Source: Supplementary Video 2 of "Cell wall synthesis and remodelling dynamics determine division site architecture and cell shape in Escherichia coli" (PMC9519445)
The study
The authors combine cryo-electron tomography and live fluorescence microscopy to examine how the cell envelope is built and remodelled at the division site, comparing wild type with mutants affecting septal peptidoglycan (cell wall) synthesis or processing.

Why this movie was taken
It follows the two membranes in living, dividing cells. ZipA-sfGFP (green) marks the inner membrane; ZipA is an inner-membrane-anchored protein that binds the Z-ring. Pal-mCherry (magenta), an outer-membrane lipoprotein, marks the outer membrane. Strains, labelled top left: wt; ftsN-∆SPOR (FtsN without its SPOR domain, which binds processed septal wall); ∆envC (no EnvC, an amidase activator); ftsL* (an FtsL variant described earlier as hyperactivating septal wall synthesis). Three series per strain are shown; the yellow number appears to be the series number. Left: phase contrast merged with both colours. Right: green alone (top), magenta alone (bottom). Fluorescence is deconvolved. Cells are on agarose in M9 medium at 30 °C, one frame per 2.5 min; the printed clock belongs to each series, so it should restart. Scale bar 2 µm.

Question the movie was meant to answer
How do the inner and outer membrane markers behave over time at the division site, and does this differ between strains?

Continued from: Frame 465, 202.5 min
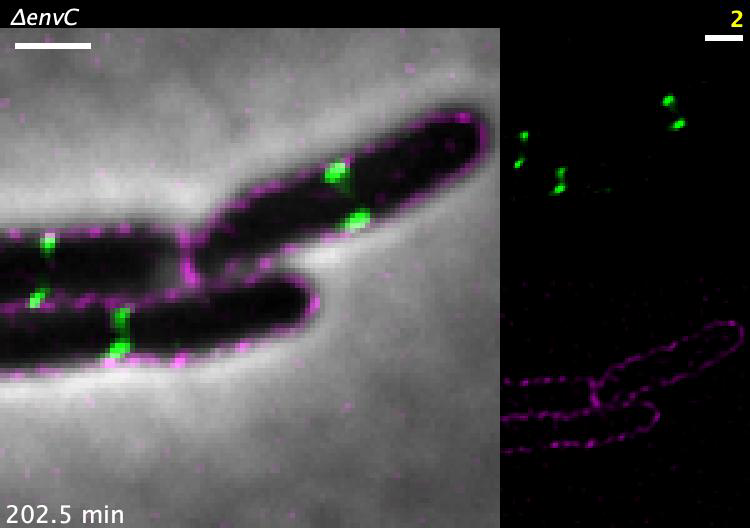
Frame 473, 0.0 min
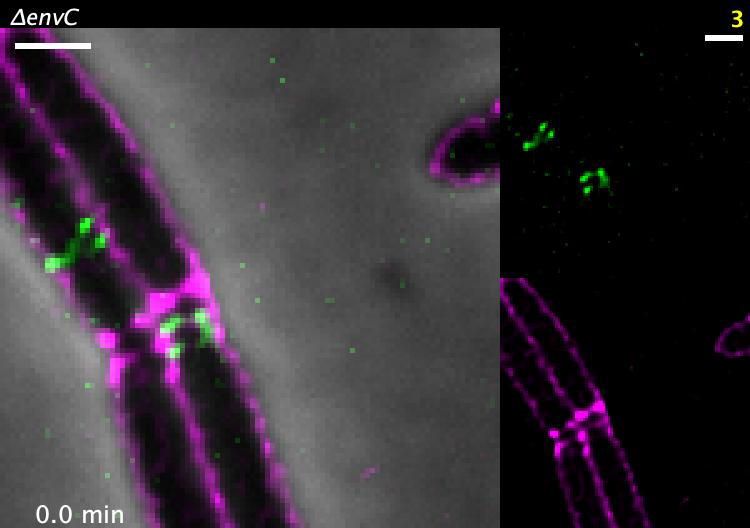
The earlier *ΔenvC* pair was still in contact behind its Pal band at 212.5 min, with ZipA rings still wide, so neither division nor separation visibly advanced. The new series shows two different *ΔenvC* chains lying side by side, each with a junction where Pal is dense in wedges or a thick band between cytoplasms. This again fits septal wall that is cut slowly without EnvC, although touching poles could look similar.

ZipA placement looks less orderly here. One cell carries an oblique ZipA band, forked at one edge, about 2–3 µm from its junction; this is probably a tilted or still-condensing ring, with little Pal enrichment. In the other chain, ZipA forms an arc beside the Pal-rich junction, around the end of one cell. It may be a dispersing divisome, or a second ring next to the old septum. A small phase-dark area between the arc and the Pal band hints at a minicell-like compartment, but one frame cannot settle this.

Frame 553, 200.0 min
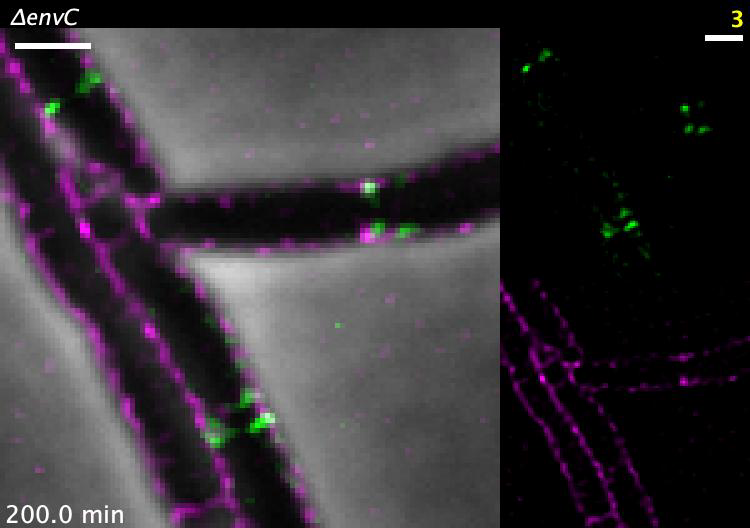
The *ΔenvC* chain on the side nearest the open agarose turns its misplaced ring into a minicell division. The ZipA arc beside the old junction resolves into two parallel bands by 15 min, narrows around a small dark compartment by 30 min and is gone by 40 min; at 50–70 min two compartments about 1 µm long sit between Pal wedges. They stay clustered while the long cells slide past, and one turns paler by 170 min, perhaps from lysis or a focus change.

The other chain closes two more sites. ZipA leaves its oblique ring by 20 min, followed by Pal wedges and a crossing near 40 min; its next ring is gone by about 55–60 min, with a thin Pal line at 70 min and a clear one by 95 min. Pal again trails ZipA.

Later rings stall. The long cell beyond the compartments and a neighbour growing in from the side alternate between single and paired ZipA bands, still wide at 200 min. Similar tangled rings fill *ΔenvC* cells in the study's 3D views, so poor ring condensation is likelier than two separate divisions.

A branched Pal-positive tangle crosses the open agarose at 35–50 min, touching no cell at 40 min, so such material can be loose outer membrane or debris.

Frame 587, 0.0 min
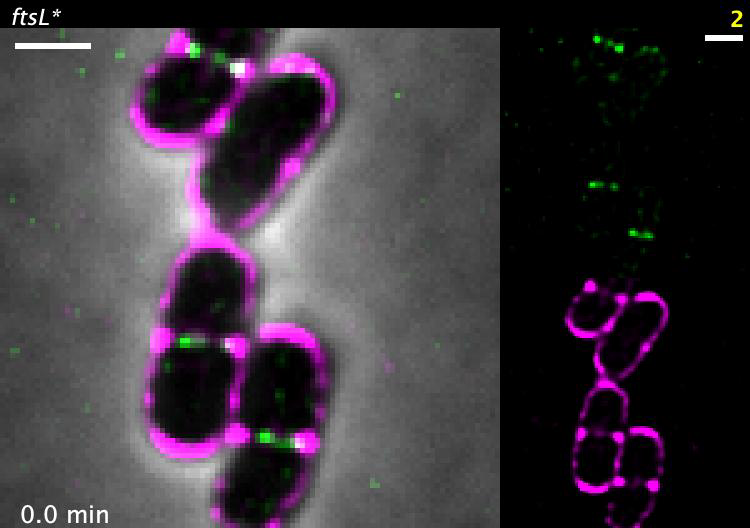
The *ftsL\ cells build and close septa while still short for their width, unlike the stalled *ΔenvC* chains, where one long cell's paired ZipA bands dispersed by 215–220 min without leaving a notch or Pal band, although that cell was also losing focus. In the first *ftsL\ series, one of two joined cells has Pal at a ring edge at 7.5 min and at both edges by 17.5 min. ZipA is mostly gone by 37.5 min, leaving Pal wedges that become a broken band across the septum by 47.5 min. Its neighbour, slower, draws ZipA into a bar, off-centre at 47.5 min, that is still there at 57.5 min, with Pal still at the edges. The inner membrane may therefore lead modestly.

From other work, activating FtsL mutations make FtsWI less dependent on FtsN (PMC7733951), so constriction probably starts earlier at a given size. Closure in roughly 20–30 min in one cell, but over 40 min in the other, is not clearly faster than in wild type.

The current frame shows different *ftsL\ cells, three with Pal-flanked ZipA rings; a tapered, Pal-rich junction without ZipA probably marks a finished inner-membrane division.

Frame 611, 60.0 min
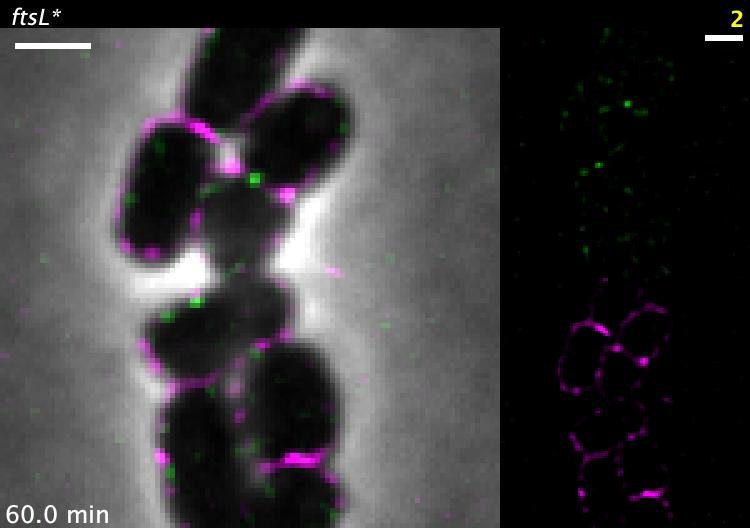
All three starting *ftsL\ rings finish within 20 min, and a fourth, new ring is almost done by 60 min. The right-hand pair of cells loses ZipA from its septum by 10 min, the other two by 20 min after their rings tighten into short bars. Pal spans the middle septum by 15–20 min, but in the right-hand pair it stays as two edge wedges through about 20 min and forms a continuous band by 25–30 min. This supports a modest inner-membrane lead that varies between septa.

The longest cell shows ZipA at one edge by 15 min and both edges by 25–40 min, then a tighter pair at 50 min and one remaining spot between Pal wedges at 60 min. Its final narrowing is brisk, consistent with hyperactivated FtsWI, though overall timing is not clearly faster than wild type.

Pal thins at the old tapered junction while both adjoining cell ends grow paler and stay in contact. Growth in the crowded chain is probably tilting them out of focus; total Pal signal also falls to about a fifth, so bleaching probably adds to the loss. Daughters carry only scattered ZipA spots, with no clear new rings.

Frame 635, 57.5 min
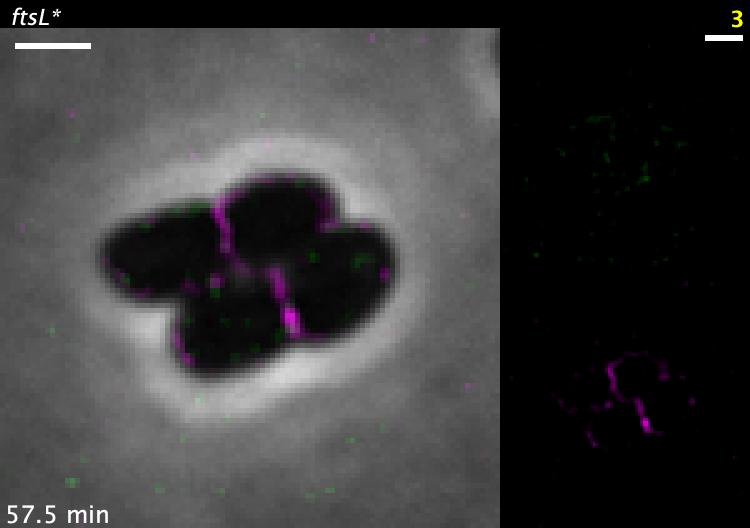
Both *ftsL\ cells, probably sisters that have slid side by side, complete their next division one after the other. In the upper cell, ZipA at the Pal-marked edges condenses into a bright bar between them by 17.5 min and breaks into faint spots by 22.5–27.5 min, as Pal extends inward. The lower ring is clear at both edges by 27.5 min, with Pal obvious at only one; by 37.5 min it is a ZipA bar, brightest near one edge, so closure may be lopsided. By 47.5 min little ZipA remains and Pal is still uneven, but a Pal band spans both septa by 52.5–57.5 min.

The lower closure takes about 20 min, at the fast end of wild type and consistent with hyperactive FtsWI. Any inner-membrane lead is brief, unlike in *ΔenvC*. Pal fades from the adjacent new poles, but the whole-field Pal signal drops to about a fifth over the same hour, so bleaching probably explains much of this and movement to the septa only part. The stubby daughters remain end to end without clear new rings, though dim ZipA could hide early ones.

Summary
*E. coli* divides by coordinating three envelope layers: the ZipA-tethered Z-ring directs septal wall synthesis, amidases split that wall, and Tol–Pal helps draw the outer membrane inward. In wild type, ZipA marks midcell first and Pal joins the ring edges as constriction begins (about 15 then 35 min, series 2). ZipA narrows and leaves within about 40 min, then reappears in the daughters within about 10 min, giving a cycle of 60–70 min. Pal remains at the new poles.

*ftsN-∆SPOR* cells place rings normally but close them more slowly and variably, in about 60 to 100 min, and one cell abandoned constriction. In *∆envC*, ZipA leaves septa while Pal is still at the edges (15–65 min, series 1). Sisters stay joined for longer, one chain forms minicell-like compartments, and later rings remain wide and poorly condensed to 200 min as growth slows. *ftsL\ cells divide while short; some rings close in 20–30 min, but one took over 40 min.

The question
The movie answers this partly. In wild type, Pal follows the ZipA ring closely (series 1, 20–40 min; series 3, 45–60 min), so the two membranes appear to constrict nearly together. *ftsN-∆SPOR* keeps this coupling but slows it (series 1, 42.5–97.5 min). *∆envC* uncouples them most clearly: ZipA is gone at 15 min, whereas Pal forms a solid band only by 75–80 min (series 1); the gap is about 20 min in series 2 (22.5 to about 40 min) and similar in one chain of series 3. *ftsL\ shows at most a brief inner-membrane lead (series 2, 10–30 min; series 3, 47.5–57.5 min). Few cells, side views, limited resolution and fading Pal signal in the mutants remain problems, and neither ZipA loss nor a Pal band proves membrane closure.

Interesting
1. One *ftsN-∆SPOR* cell started constricting, lost ZipA by 80 min and smoothed its notch by 120 min, while growing from about 7.5 to 13.7 µm. Constriction may be reversible until septal synthesis is self-sustaining. I am confident of the retreat in this cell, but not of its cause. Imaging FtsN and FtsW with a fluorescent D-amino acid pulse would show whether synthesis stops before the ring disperses.

2. A *∆envC* chain made compartments about 1 µm long beside an old junction (series 3, 0–70 min). Uncut septa may retain divisome-recruiting factors, or Min or nucleoid control may be disturbed. The compartments are fairly clear; the mechanism is a guess. Labelling MinD and DNA, and restoring EnvC, would test it.

3. Pal-positive threads lay beside *∆envC* cells and had mostly gone by 32.5 min (series 2); a similar branched tangle drifted across open agarose without touching a cell (series 3, 35–50 min). They may be shed outer membrane where wall attachment is poor, but the loose tangle makes debris quite possible, so confidence is low. A second outer-membrane marker and cryo-tomography would distinguish these.

